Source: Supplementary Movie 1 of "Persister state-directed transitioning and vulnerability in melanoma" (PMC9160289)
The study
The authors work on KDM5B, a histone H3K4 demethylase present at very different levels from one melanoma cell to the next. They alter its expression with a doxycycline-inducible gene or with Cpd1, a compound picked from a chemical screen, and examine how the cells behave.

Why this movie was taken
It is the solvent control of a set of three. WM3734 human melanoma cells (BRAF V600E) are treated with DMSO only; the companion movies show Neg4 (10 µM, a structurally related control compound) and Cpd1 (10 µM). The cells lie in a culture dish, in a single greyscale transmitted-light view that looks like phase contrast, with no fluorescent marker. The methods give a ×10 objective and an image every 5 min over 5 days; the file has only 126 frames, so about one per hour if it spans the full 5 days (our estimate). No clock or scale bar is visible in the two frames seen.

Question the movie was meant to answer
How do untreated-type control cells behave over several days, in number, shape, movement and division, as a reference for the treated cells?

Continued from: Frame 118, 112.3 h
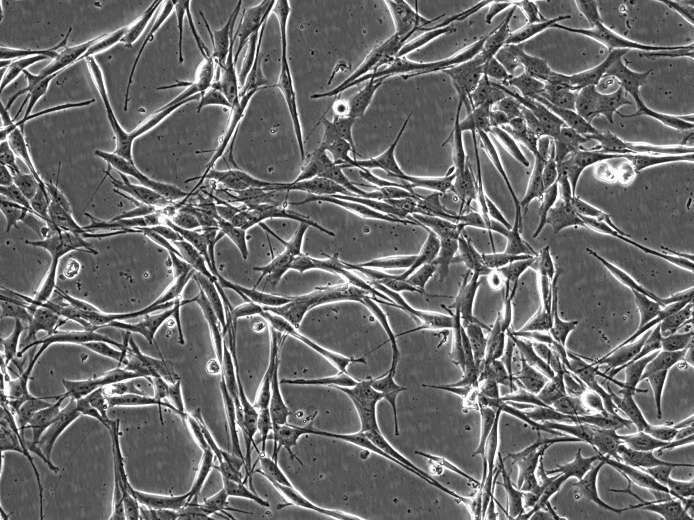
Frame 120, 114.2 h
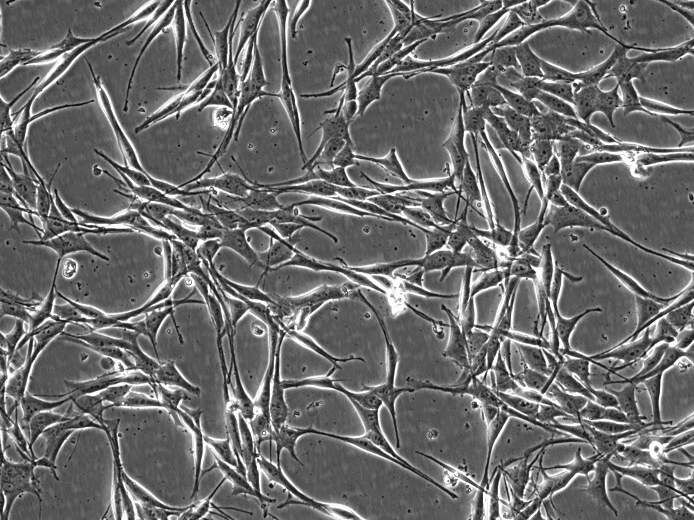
The DMSO control still cycles quickly, and the roundings seen at 112.3 h were brief. The upper-middle round cell was narrowing by 113.3 h, and two slender cells now lie close by, possibly its daughters. The right-centre round cell became a paler, irregular body and then flat cells; it probably divided, but crowding hides the daughters. The swelling cell at the lower right also flattened. Nearby, an oval cell at 113.3 h has now rounded up, while a cell in the mid-dish strand has become a ragged, blebbing body, so division and death both remain possible for it.

The slow right-hand spheres, still bubbly at 113.3 h, have collapsed to a smaller clump against the strand. Breakdown is likely, though late respreading into the strand is not excluded. In the upper left, a refractile body appeared below the cluster at 113.3 h and persists, perhaps a detached, dying cell.

Beside it, the arm bridging to the forked cell let go by 113.3 h and both sides straightened, as expected when tension breaks weak contacts.

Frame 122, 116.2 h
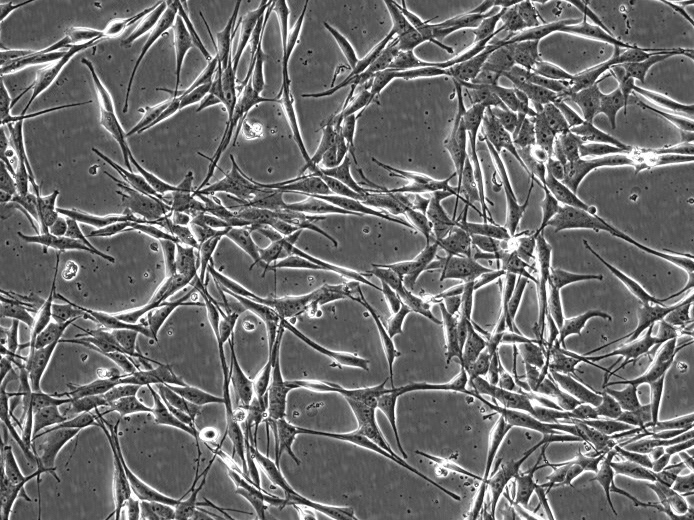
The DMSO control is still dividing late in its fifth day. The ragged, blebbing body in the mid-dish strand had become two separate bright bodies by 115.2 h, one smooth and one irregular, and small spread cells occupy the spot now, which favours division over death. At the left, flat cells gave way to a bubbly bright body at 115.2 h, and small flat cells lie there an hour later, so division is likely there too. The rounded cell at the lower right has also flattened, but crowding hides any daughters.

In the upper-right cluster, a cell blebbed heavily at 115.2 h and is now a smooth sphere, perhaps as its cortex stabilises before division. Another cell has rounded beside the lower-left-centre strand.

The slow right-hand clump has resolved into two bright bodies within its strand, so breakdown is less certain than I suggested: late respreading and trapped dying cells both remain possible. The upper-left refractile body drifted without respreading, consistent with a detached, dying cell.

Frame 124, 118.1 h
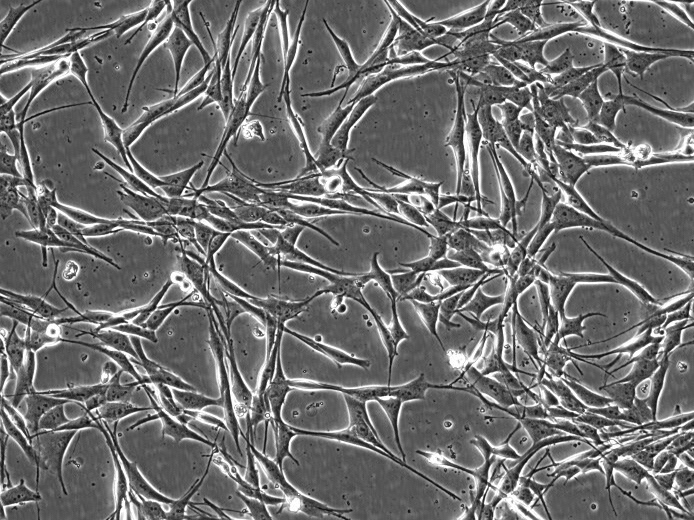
The DMSO control is still sending cells into rapid rounding near the end of day five. The upper-right smooth sphere had flattened by 117.1 h, but crowding hides any daughters. A lower-right cell was round at 117.1 h, and small spiky cells lie there now, so it probably divided. Of two bright cells in the right-centre strand at 117.1 h, one has flattened and the other remains rounded.

At the left-centre, a curved edge of flat cells was intact at 117.1 h, but has pulled away, and two touching spheres sit there now. They are probably new daughters whose rounding released tension on that strand. Another cell has rounded in the central strand, and a bubbly body at the edge of the right-centre cluster could be dividing or dying.

In the upper left, a cell rounded at 117.1 h has largely flattened, and an arm now links its strand to the forked cell. The slow right-hand clump still contains a blebbing sphere over 11 h after pairing, again favouring trapped dying cells, unless a neighbour has newly rounded.

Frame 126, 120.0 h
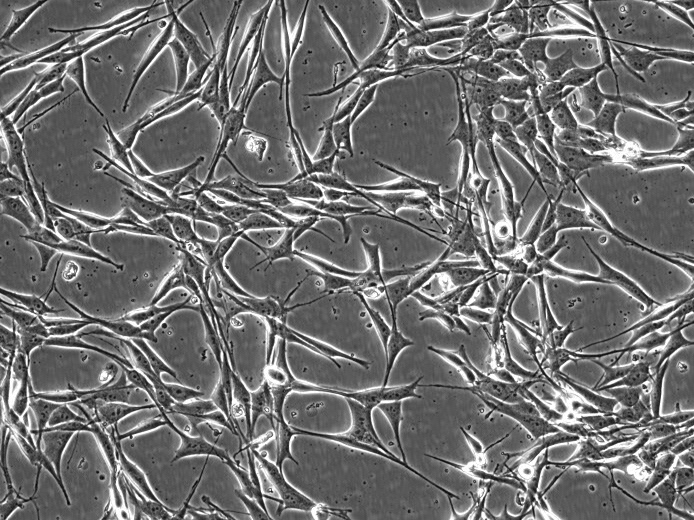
The DMSO control ends its fifth day still dividing. In the central strand, an oval cell at 118.1 h was two touching spheres at 119.0 h and is flat among its neighbours now, so it probably divided and respread within two hours. The left-centre spheres had already flattened by 119.0 h, re-forming the strand edge there, which supports their being daughters. The bubbly body by the right-centre cluster gave way to separate bright bodies and then a side-by-side spindle pair, favouring division over death, though blebbing material remains nearby. At the lower right, a cell round at 119.0 h is now a bright, lobed body, perhaps dividing.

Newly rounded cells, including one on the lower-centre strand, show that entry into mitosis continues despite crowding. The slow right-hand clump is still bright and irregular about 13 h after pairing, most compatible with trapped dying cells.

The baseline for Cpd1 is therefore sustained, unsynchronised division, mostly spindle-shaped motile cells, remodelling strands and little apparent death.

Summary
WM3734 melanoma cells multiply under BRAF V600E signalling, which is known to drive proliferation. To divide, they loosen their adhesions, round up, split and respread, presumably by actomyosin contraction. Here about two dozen cells in open dish became roughly forty by 15.4 h, sixty by 30.7 h and ninety by 46.1 h, a net doubling time near 24 h. Growth then appeared to slow, to about 110 at 61.4 h and perhaps 150 at 89.3 h; overlap prevented reliable later counts. Cells and their halos covered about a tenth of the field at first and nearly three quarters at the end. Mitoses stayed unsynchronised and continued to the end. One cell went from spindle to two spread daughters between 90.2 and 93.1 h.

Cells began as separate triangles and spindles, crawled, and exchanged neighbours. By 76.8 h many were elongated and joined in strands around open dish, and this network kept remodelling to 120.0 h. A few cells probably died: a ring-like body on the left did not respread from about 65 h to the end, and refractile bodies are more numerous late on. Times assume the file spans five days.

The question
The movie answers this partly. Control cells increase severalfold (0.0, 76.8 and 120.0 h), lengthen and form strands, keep moving and rearranging, and still round and divide late (100.8, 110.4 and 119.0–120.0 h). That is a clear qualitative reference. In the companion movies, cover rises to a similar level with Neg4 but only to about half the field with Cpd1; these are single fields, and cover is not cell number. The rates are uncertain: cells cross the edges, overlap hides late cells, and hourly frames can miss brief mitoses. Later frames were also examined more closely, so the many late divisions described do not mean that division became more frequent. Death seems limited but was not measured. KDM5B is invisible, and this movie cannot exclude a DMSO effect.

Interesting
1. Two sisters kept different cycle times. Their mother had split by 21.1 h; one sister divided at about 55 h, roughly 34 h later, while the other was still undivided at 72.0 h, about 51 h later. Confidence is high up to then; crowding hides what followed. Unequal inheritance, chance or a KDM5B-high slow state could explain it. Lineage tracking with a KDM5B reporter would test this.

2. Cells gather into strands while dish remains open (76.8–120.0 h). The pattern is clear. It could reflect cell adhesion, contact guidance or deposited matrix. Blocking N-cadherin or myosin, and staining fibronectin, would separate these.

3. Net growth seems to slow after about 46 h although mitoses persist. Confidence is moderate to low, because counts are rough. Longer cycles, crowding, nutrient depletion, departure or death are all possible. Nuclear-reporter tracking with a death dye, at several seeding densities and with medium changes, would test this.

4. Respreading after rounding varies. Most daughters flattened within one to three hours, but a right-hand pair seen at 106.6 h stayed rounded for hours, and a bright clump lay in its strand at 120.0 h. Failed mitosis or trapped dying cells are likely, though crowding makes its identity uncertain. The 5-min images with histone, adhesion and caspase reporters could distinguish them.

